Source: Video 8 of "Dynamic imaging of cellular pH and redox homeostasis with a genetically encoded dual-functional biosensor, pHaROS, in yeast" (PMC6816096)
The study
The authors built pHaROS, a fusion of iLOV (fluorescence follows redox state) and mBeRFP (fluorescence follows pH), to measure both in living cells. Here they use it during budding of Saccharomyces cerevisiae.

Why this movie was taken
It is one of a set following single cells under normal growth conditions. The strain is wild-type BY4741 with a nucleus-targeted probe, NLS-pHaROS, imaged by spinning disc confocal at 30 °C. One panel shows a pseudocoloured ratio image. If it is the redox movie, colour reports Eh (scale -310 to -250 mV; iLOV signal over calculated maximum mBeRFP signal); if pH, the scale is 5.0 to above 7.4. The yellow outlines are not explained. One frame every 5 min, clock printed, 0 to 300 min. No scale bar is visible.

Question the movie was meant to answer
How does the nuclear probe's signal change, in level and position, as this cell is followed over time?

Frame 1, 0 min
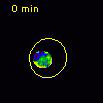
A budding yeast cell is carrying pHaROS in its nucleus: the nuclear localisation signal recruits importins, which carry the probe through the nuclear pores and concentrate it inside. There, iLOV follows redox state and mBeRFP follows pH. Nuclear redox is set largely by the balance of reduced and oxidised glutathione, maintained by NADPH-dependent glutathione reductase. Because nuclear pores pass small solutes freely, nuclear redox and pH should normally stay close to those of the cytosol. Following one cell for five hours asks whether that balance holds as the nucleus moves and, if the cell divides, is shared with a bud. In yeast the envelope stays intact through mitosis, so the probe can mark the nucleus throughout.

At the start the cell appears unbudded, with one round outline, probably its boundary, and one compact nucleus. This fits G1, though an out-of-plane bud cannot be excluded. Where the nucleus lies in the cell is uncertain: the paired movie of this same cell shows the outline shifted by more than half a cell radius relative to the same nucleus, so it is a drawn guide. Most of the nucleus reads mid-range, with a different ratio on one flank. Small solutes would even out such a difference quickly, so it more likely reflects weak signal or channel misalignment, as the extreme values at the rim probably do, or perhaps the nucleolus, than a real redox or pH gradient.

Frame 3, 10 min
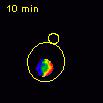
The cell has begun a new bud, so it was already in late G1, probably past Start, at the opening frame. The bud is outlined at 5 min and has grown to a bit under a third of the mother's diameter by 10 min, which supports reading the outlines as cell boundaries. In budding yeast, Cln-Cdk1 activity triggers Cdc42 to polarise at one cortical site, and actin cables then deliver secretory vesicles there, adding membrane and wall to the bud while the mother barely grows.

The nucleus stays whole, with no probe in the bud. Movement to the neck normally comes later, when Kar9- and dynein-guided microtubules pull it; its exact place in the mother cannot be read from the drawn outline.

The ratio now runs steeply from low on one flank to high on the other, while the other ratio of this cell shows no comparable full-width gradient at 5 or 10 min. This weakens the nucleolus idea and favours misalignment between channels, so no real redox or pH shift can be claimed.

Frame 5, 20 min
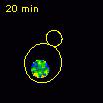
The cell is putting its growth into the bud, which widens from just under a third to a bit over two fifths of the mother's outlined diameter. If the bud is roughly spherical, its volume has about tripled in 10 min. Its round shape suggests that new membrane and wall are being added over much of its surface. In budding yeast, septins at the neck help keep this growth on the bud side. The mother's outline is an exact copy in every frame, so it cannot show whether the mother also grows.

The nucleus remains undivided, with no probe signal in the bud. Bud size fits S phase or early G2, when DNA is normally replicating before the nucleus is drawn to the neck, though neither DNA nor spindle is labelled.

The steep side-to-side ratio difference has given way to a mottled, mostly mid-range nucleus. Its rapid loss further supports misalignment as its cause. The interior dips slightly at 15 min but recovers by 20, so there is no sustained redox or pH shift as the bud grows.

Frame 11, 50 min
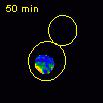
The cell is now large-budded but has not divided its nucleus. Over these 30 min the bud widens steadily from just over two fifths to about three quarters of the mother's outlined diameter, roughly a sixfold volume gain if spherical. Its round form fits growth over the whole bud surface, which in budding yeast follows the switch from apical to isotropic growth driven by Clb-Cdk1.

No probe has entered the bud, and the nucleus is still one compact mass, covering somewhat more area than at the start. The cell is therefore probably still before anaphase, in G2 or early mitosis, with Kar9- and dynein-dependent positioning yet to finish. Growth of the nucleus alongside the cell is expected, since yeast keeps nuclear volume a fairly constant share of cell volume (PMC10298490).

At 25 min the nucleus looked narrow and steeply graded, then recovered within 5 min, again fitting mismatch between channels. The interior reads lower at 45 and 50 min. That could mean a more reduced nucleus, or a more acidic one if this is the pH movie, but two frames with a persisting high flank cannot yet establish it.

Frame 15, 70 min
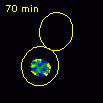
The cell has grown its bud to nearly the mother's size while its nucleus remains undivided. Over these 20 min the bud goes from about three quarters to just over nine tenths of the mother's outlined diameter, roughly a 1.8-fold volume gain, slower in relative terms than before. It has become slightly oval, lengthening roughly along the mother-bud axis.

No probe is visible in the bud. Budding yeast often enter anaphase at about this bud size, so the cell is probably in late G2 or before anaphase in mitosis. Slow growth, incomplete spindle positioning or a checkpoint delay could each explain the wait; without a spindle marker they cannot be separated.

The low nuclear reading at 45 and 50 min was transient: the interior is partly recovered at 55 min and back to a mottled mid-range by 60, with high patches shifting around the rim. The other ratio of this cell rises while this one falls at 50 min, so a change in a channel used by both could explain the dip. Nuclear homeostasis shows no sustained shift as the bud finishes growing.

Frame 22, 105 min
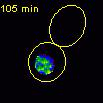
The cell still has not divided its nucleus, about 100 min after budding. The bud enlarges to 75 min, when its outline is about as wide as the mother's. After that the drawing cannot report growth: the same bud outline is repeated through 100 min, then replaced at 105 by a tilted, slightly larger one.

The nucleus keeps its size or grows slightly, with no probe in the bud. This argues against division with a sister out of focus, which should have left a smaller nucleus. A normally dividing cell from the same study put probe into its bud 65 min after budding and had two separate nuclei 5 min later, so this cell is clearly late. Slow growth, imaging stress or a checkpoint delay is possible, though none is shown.

The reading rises at 75 and 80 min, mostly in the half away from the bud, but falls again by 85 to 90. The undisturbed dividing cell shows swings as large. Such a brief, patchy rise cannot establish oxidation or, in the pH movie, alkalinisation; nuclear homeostasis shows no sustained shift.

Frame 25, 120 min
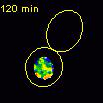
The cell remains held before nuclear division, now about 115 min after budding. The mother and bud outlines are copies reused between frames, so whether the bud is still growing cannot be told. A bud already about the mother's size beside an undivided nucleus nevertheless makes it unlikely that the cell is waiting only to grow; a delay in DNA replication or spindle assembly is more likely, though the movie cannot say which.

The nucleus is roughly round at 110 and 115 min and looks slightly longer at 120, but in one frame and without pointing clearly into the neck, so this is not yet anaphase. No probe is visible in the bud. Small apparent shifts of the nucleus inside the mother are no larger than the uncertainty in where the outline was placed, so they show neither wandering nor pulling.

The nuclear ratio rises at 110, falls at 115 and rises again at 120 min, highest on the side away from the bud. These reversals match earlier flicker and show no sustained redox or pH change.

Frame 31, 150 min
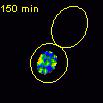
The cell is still paused with one undivided nucleus beside a large bud, now about 145 min after budding. The nucleus rounds up by 135 to 145 min and is long again at 150, about a third longer than wide, without putting probe into the bud. Its lengthening at 120 was therefore not the start of anaphase.

Failed spindle positioning alone is an unlikely cause: in dynein mutants, anaphase can still proceed inside the mother, leaving two nuclear masses there. A single mass fits better with a block before anaphase, such as a DNA-damage or spindle-assembly checkpoint holding securin (Pds1) stable. Repeated illumination could contribute, since excitation light slows yeast growth according to its cumulative dose (PMC7718758), but that is a guess here.

The nuclear reading falls to a low at 130 min, rebounds by 135 and dips again at 150. Such reversals within 5 min still show no sustained redox or pH shift during the pause.

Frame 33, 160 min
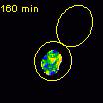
The cell stays paused, about 155 min after its bud appeared, with one undivided nucleus and no probe in the bud. The nucleus is rounder at 155 min and longer at 160, tilted roughly toward the neck. The other ratio movie shows the same change in shape, so it is not a masking effect. Similar lengthening at 120 and 150 min reversed, so this is not yet anaphase. It could be weak microtubule pulling, envelope flexing or a change in the optical section.

Nuclear position could in principle separate the causes of a block. In yeast arrested by a DNA-damaging drug, the nucleus often reaches across the neck (PMC4572706), whereas cells that lose their microtubules keep it in the mother (PMC10298490). Here the two ratio movies place the outline differently around the same nucleus, one putting it distinctly nearer the neck, so its position favours neither explanation.

The nuclear reading falls at 155 min, especially on the bud-facing side, then rises there by 160. This matches the earlier flicker, so no sustained redox or pH shift accompanies the pause.

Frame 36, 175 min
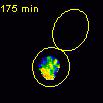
The cell remains paused about 170 min after budding, with one nucleus and no probe in the bud. The nucleus stays long and becomes notched at 165 min, rounds up by 170, then looks tapered at 175; the other ratio of this cell shows a similarly irregular nucleus at 165. This lengthening has reversed like the earlier ones and gives no sign of a steadily elongating anaphase spindle. The nucleus also shows nothing like the halving expected if a sister had left the focal plane; its area is if anything larger than an hour before. In other work, yeast held in mitosis keep expanding the nuclear envelope, which bulges beside the nucleolus (PMC10298490); a slack, growing envelope could explain these shapes, though weak signal at the edge could add to them.

The reading falls on the bud-facing flank at 165 min, rises there by 170, and is highest on the opposite side at 175. Small solutes mix far too fast for such lasting differences across one nucleus, so nuclear motion or channel mismatch remains likelier than a redox or pH change.

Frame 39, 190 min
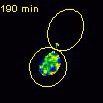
The cell is now drawing its nucleus to the neck, the first sustained step toward sharing it with the bud, about 185 min after budding. A normally dividing cell from the same study reached this step 65 min after budding. The nucleus is rounded at 180 min, tapers toward the neck by 185 and reaches almost to it at 190, while a small patch of probe appears just inside the bud. That patch is probably the tip of a nuclear extension passing through the narrow neck, though a single faint frame needs confirmation.

Such directed movement fits dynein pulling cytoplasmic microtubules along the bud cortex, or a spindle lengthening through the neck. Either would need working microtubules, which argues against a complete loss of them as the cause of the delay. Most of the nucleus is still in the mother, so this could be insertion before anaphase, early anaphase or a reversible excursion.

The side-to-side ratio difference is gone by 180 min and the nucleus stays mottled and mostly mid-range, so its move brings no clear redox or pH shift.

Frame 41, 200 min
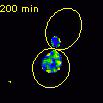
The cell is now threading its nucleus through the neck, so the faint probe patch at 190 min was real. The lobe in the bud enlarges at 195 and again at 200 min, to about half the width of the mother lobe, while the mother lobe shortens and tapers into the neck. Envelope and nucleoplasm are probably flowing through one continuous, hourglass-shaped nucleus, although no bridge is resolved across the neck.

Ten minutes of one-way transfer makes a brief excursion less likely and fits sustained dynein pulling or early anaphase. The bud lobe stays close to the neck, however, whereas the fast phase of anaphase usually sends it deep into the bud within minutes. Chromosome separation therefore cannot be inferred.

The bud lobe reads mixed at 195 min but mostly low at 200, and the mother lobe also dips. This could mean a more reduced nucleus, or a more acidic one if this is the pH movie, but a small, moving lobe with weak signal in one frame cannot establish that.

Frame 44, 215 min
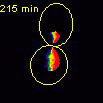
The cell has paused again with its nucleus straddling the neck. The bud lobe enlarges only slightly by 205 min, then remains about half the mother lobe's width through 210 and stays close to the neck, while the mother lobe hardly shrinks. Fifteen minutes without further elongation is too long for the fast phase of a normal anaphase: a normally dividing cell from the same study had two well-separated nuclei 5 min after probe first appeared in its bud. This weakens the early-anaphase reading. It fits a nucleus pulled partly through the neck by dynein while its chromosomes are still held together. That bow-tie posture is common in yeast arrested before anaphase by a DNA-damaging drug, where it needs dynein (PMC4572706), and also occurs when the anaphase-promoting complex is blocked (PMC5365125), so it does not identify the cause.

The low reading at 200 min has reversed by 205 to 210 in both lobes. At 215 both lobes look narrow and share the same steep low-to-high gradient across their width, while the other ratio of this cell shows nuclei of ordinary width without that gradient. This points to mismatch between channels, not to nuclear shrinkage or a burst of oxidation or, in the pH movie, alkalinisation.

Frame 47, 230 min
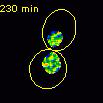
The cell has resumed moving its nucleus into the bud after the brief pause. The bud lobe widens from a little over half the mother lobe's width at 220 min to about four fifths by 225 to 230, while the mother lobe shortens slightly. If both are roughly round, the bud now holds about a third of the nuclear volume.

This slow redistribution, about 40 min after entry, fits continued pulling through the neck or a slow anaphase, and makes a lasting arrest less secure than I suggested. Both lobes still lie beside the neck, so the spindle shows no sign of the long extension that normally carries sister nuclei apart. The gap at the neck cannot show whether the envelope has split, since a thin bridge might be too faint to see.

The narrow shapes and steep gradient at 215 are gone by 220, as expected for channel mismatch. The bud lobe is uneven at 225, but both lobes read similarly mid-range at 230, so sharing brings no clear redox or pH difference between them. From 205 to 230 the nucleus mostly reads higher than it did before entering the bud; the other ratio shows no matching step, so this may be a drift in one channel and needs longer to judge.

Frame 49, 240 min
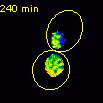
The cell has stopped moving its nucleus into the bud again, keeping it astride the neck about 50 min after entry. By 240 min the bud lobe is still roughly four fifths of the mother lobe's width. The mother lobe has not shrunk, and the gap between them is unchanged. Transfer therefore seems to come in steps, with an advance by 225 min and then a stall. This makes the slow anaphase I suggested at 230 min less likely and again favours a nucleus held at the neck while its chromosomes remain joined, perhaps under a checkpoint. Still, already separated nuclei resting close to the neck cannot be excluded without seeing DNA, spindle or a bridge.

Both lobes read low across most of their area at 235 min and recover by 240, the mother lobe reaching its highest values at the end away from the bud. The bud lobe's high flank at 235 becomes its low flank at 240, which fits motion between channels. Neither half shows a sustained redox or pH shift.

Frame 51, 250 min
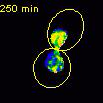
The cell's nucleus is still one continuous body passing through the neck, about 60 min after entry. The gap closes in steps: both lobes taper toward the neck at 245 min, and by 250 probe spans it as a short, thick bridge. This makes the already separated nuclei I allowed at 240 min very unlikely; the earlier gap was probably a thin or out-of-focus waist. The bud lobe also widens modestly, to nearly nine tenths of the mother lobe, so slow transfer has probably resumed. A short hourglass fits either a pre-anaphase nucleus pulled from both sides or the start of a delayed anaphase. Deep movement into the bud would favour anaphase, but neither lobe has done that.

Both lobes read higher at 245 min; by 250 the mother lobe falls, mostly along one flank, while the bud lobe stays high. Small solutes should mix through the bridge and shared cytosol, so this contrast probably reflects channel mismatch rather than separate redox or pH states.

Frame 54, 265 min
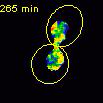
The cell is extending its nucleus farther into the bud while keeping it joined through the neck, about 75 min after entry. The bud lobe's tip advances from roughly half to three fifths of the way into the bud, mostly by 260 min, and its widest part has moved off the neck by 265. The two lobes are now nearly equal in width. The mother lobe stays beside the neck, so the gain is mainly on the bud side. This strengthens delayed early anaphase, with a spindle probably lengthening through the neck, but the slow, modest stretch could also be continued dynein pulling on an undivided spindle. The connection looks pinched at 255 and 260 min and is clear again at 265, so it has not been cut.

Both lobes drop to low readings together at 255, then recover by 260. Their matching high rims on one flank point to channel mismatch; a brief shared reduction, or acidification in the pH movie, is possible but not sustained.

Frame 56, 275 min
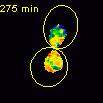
The cell has stopped extending its nucleus into the bud, about 85 min after entry. The bud lobe's tip stays a little over halfway into the bud, and by 275 min its base broadens against the neck, undoing some of the outward shift at 265. Ten minutes without further stretch weakens the delayed early anaphase I favoured then, and fits a nucleus held in the neck with its spindle still short. The two near-equal, pear-shaped lobes taper toward each other at the neck. The bridge looks thinner than at 265, but similar pinching reversed before, so it does not show that the nucleus has divided.

The mother lobe reads high almost throughout at 275, while the bud lobe is high near the neck and low beyond it. The neck side of the bud lobe also has high patches at 265 and 270, so that part is not single-frame flicker. A real difference within one lobe is still unlikely; probe thickness or channel mismatch as the bud swings is more plausible. A brief oxidation, or alkalinisation in the pH movie, needs to persist in both lobes.

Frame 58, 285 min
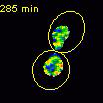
The cell is still holding its nucleus across the neck, about 95 min after entry. A clear bridge at 280 min shows that the thinner connection at 275 was not division. By 285 the probe gap at the neck has reopened, the mother lobe is rounder, and the bud lobe trails a narrow tail back toward the neck. That tail suggests a thin or out-of-focus tether, although recent separation is possible. The bud lobe's tip reaches about three fifths of the way into the bud, no farther than at 265, and the mother lobe stays near the neck. With no sustained spindle-like extension, a nucleus held with its chromosomes still joined remains likelier than anaphase.

The high mother-lobe reading is gone by 280. The bud lobe's high neck side intensifies at 280, then gives way to a mottled mid-range reading like the mother's at 285. The high readings at 275 and 280 did not last in both lobes, and the other ratio shows no high band at the neck at 275 or 280. This argues against a sustained nucleus-wide oxidation or, in the pH movie, alkalinisation; the bud's changing tilt supports channel mismatch.

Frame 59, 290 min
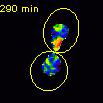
The cell is still holding one nucleus across the neck, about 100 min after entry. Both lobes taper to the neck and their probe nearly meets there at 290 min, so the recent separation I allowed at 285 is unlikely. The bud lobe now has a rounded head and a distinct tail back to the neck. Its tip is still about three fifths of the way into the bud and the mother lobe stays beside the neck, so the nucleus is changing shape without the sustained stretch of anaphase. The tail could be slack envelope or trailing nucleolus, though neither is labelled.

The mother lobe and most of the bud head fall low together, as they did briefly at 235 and 255, while the tail reads very high. High patches have recurred on this neck side since 265, so bud tilt alone explains them less well than I suggested. Thin probe mixed with background or autofluorescence is plausible; a redox or pH difference confined to the tail is not, because small solutes would quickly even it out.

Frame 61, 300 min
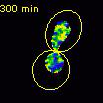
The cell ends the movie with its nucleus still astride the neck, about 295 min after budding and 110 min after entering the bud. Probe is continuous through the neck at 295 min. By 300 the yellow outline obscures the neck, but the lobes meet it on both sides, so there is no sign of separation. The bud lobe reaches slightly farther, to about seven tenths of the way in, while the mother lobe rounds and shortens slightly. The nucleus barely changes in overall length, so this small shift fits dynein pulling better than anaphase spindle elongation. A checkpoint arrest, perhaps imaging-induced, remains a guess.

At 295 min both lobes read high together, as they did at 245. Channel mismatch explains a shared rise poorly; focus, unequal channel intensity or a brief real oxidation (alkalinisation in the pH movie) could produce it. By 300 the mother lobe is low-to-mid and the bud lobe mid-range, its tail no longer distinctly high. Over five hours the nucleus changes position and its typical reading drifts modestly upward, from about two fifths of the colour range in the first 100 min to a little over half in the last 100. The drift is smaller than many single-frame swings and the other ratio stays nearly flat, so bleaching or brightness could cause it and a lasting redox or pH shift is not established.

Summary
Importins concentrate pHaROS in the nucleus, where iLOV follows redox state and mBeRFP follows pH. Nuclear pores let small solutes exchange with the cytosol, so cellular glutathione and proton homeostasis should govern both readings.

The cell starts unbudded, has a bud by 5 min, and enlarges it to about the mother's size by 75 min. Later bud growth and any mother growth cannot be judged, because the outlines are copied between frames. One undivided nucleus stays in the mother until about 185 min; its exact place there is uncertain. It then tapers toward the neck, and probe appears in the bud at 190 min. The bud lobe enlarges in steps, a bridge is clear at 250 min, and the lobe's tip is about seven tenths of the way into the bud by 300. No frame shows clear nuclear separation. A normally dividing cell from the same study entered its bud 65 min after budding and had two separate nuclei 5 min later. The study's supplement describes two movies of a cell that "cannot finish mitosis during budding", which fits this one. Dynein pulling on a nucleus held before anaphase, or a stalled anaphase, could produce it; spindle and DNA are unlabelled.

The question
The movie answers clearly for which compartment holds the probe and only partly for level. The probe stays in one mass in the mother (0 to 185 min), enters the bud at 190, and occupies two lobes joined through the neck by 250 and again at 265, 280 and 295. Division is not shown.

The level swings from frame to frame, with lows at 45 to 50, 130, 235 and 255 min and highs at 80, 245 and 295, mostly reversing within 5 to 10 min. Swings in the normal cell are as large, so they are not a mark of the stall. Typical values drift from about two fifths to a little over half of the colour range, while the other ratio of this cell stays nearly flat; bleaching or brightness could cause this. The steepest flank gradients (5, 10, 25 and 215 min) lack a full-width counterpart in the other ratio, so they are probably channel mismatch. File order would allow this to be either the pH or the Eh movie of the pair, and the colour level does not settle it.

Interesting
First, the probe-filled nuclear area grows throughout. It rises about 65% from the first 10 min to 175 to 190 min (about 35% in the other ratio movie), then about another 70% by 290 to 300 min in both. Splitting one sphere into two equal ones would add only about a quarter, so nuclear volume may rise roughly 1.5-fold after entry. In mitotic blocks yeast keeps expanding its nuclear envelope (PMC10298490), which could produce these bilobed shapes. Confidence is moderate for area and low for volume, because focus, flattening or thresholding could contribute. Z-stacks with Nup49-mCherry would test it.

Second, nuclear entry comes about 185 min after budding and stalls across the neck for 110 min. DNA-damage arrest gives a dynein-dependent bow-tie nucleus (PMC4572706), and a block of the anaphase-promoting complex also leaves the nucleus across the neck (PMC5365125). Excitation light can slow yeast in a dose-dependent way (PMC7718758). Confidence is high in the delay, low in its cause. Compare light doses, image Spc42 and histone markers, and test *rad9Δ*, *mad2Δ* and *dyn1Δ*.

Third, the mother and bud lobes tend to rise and fall together (correlation about 0.7), as at 235, 255 and 295 min. Shared focus or channel brightness could do this, and the two ratios of this cell tend weakly to step in opposite directions, as a channel common to both would cause. Brief real redox or pH changes remain possible, with low confidence. Simultaneous two-channel imaging and a redox- or pH-insensitive control would separate them.

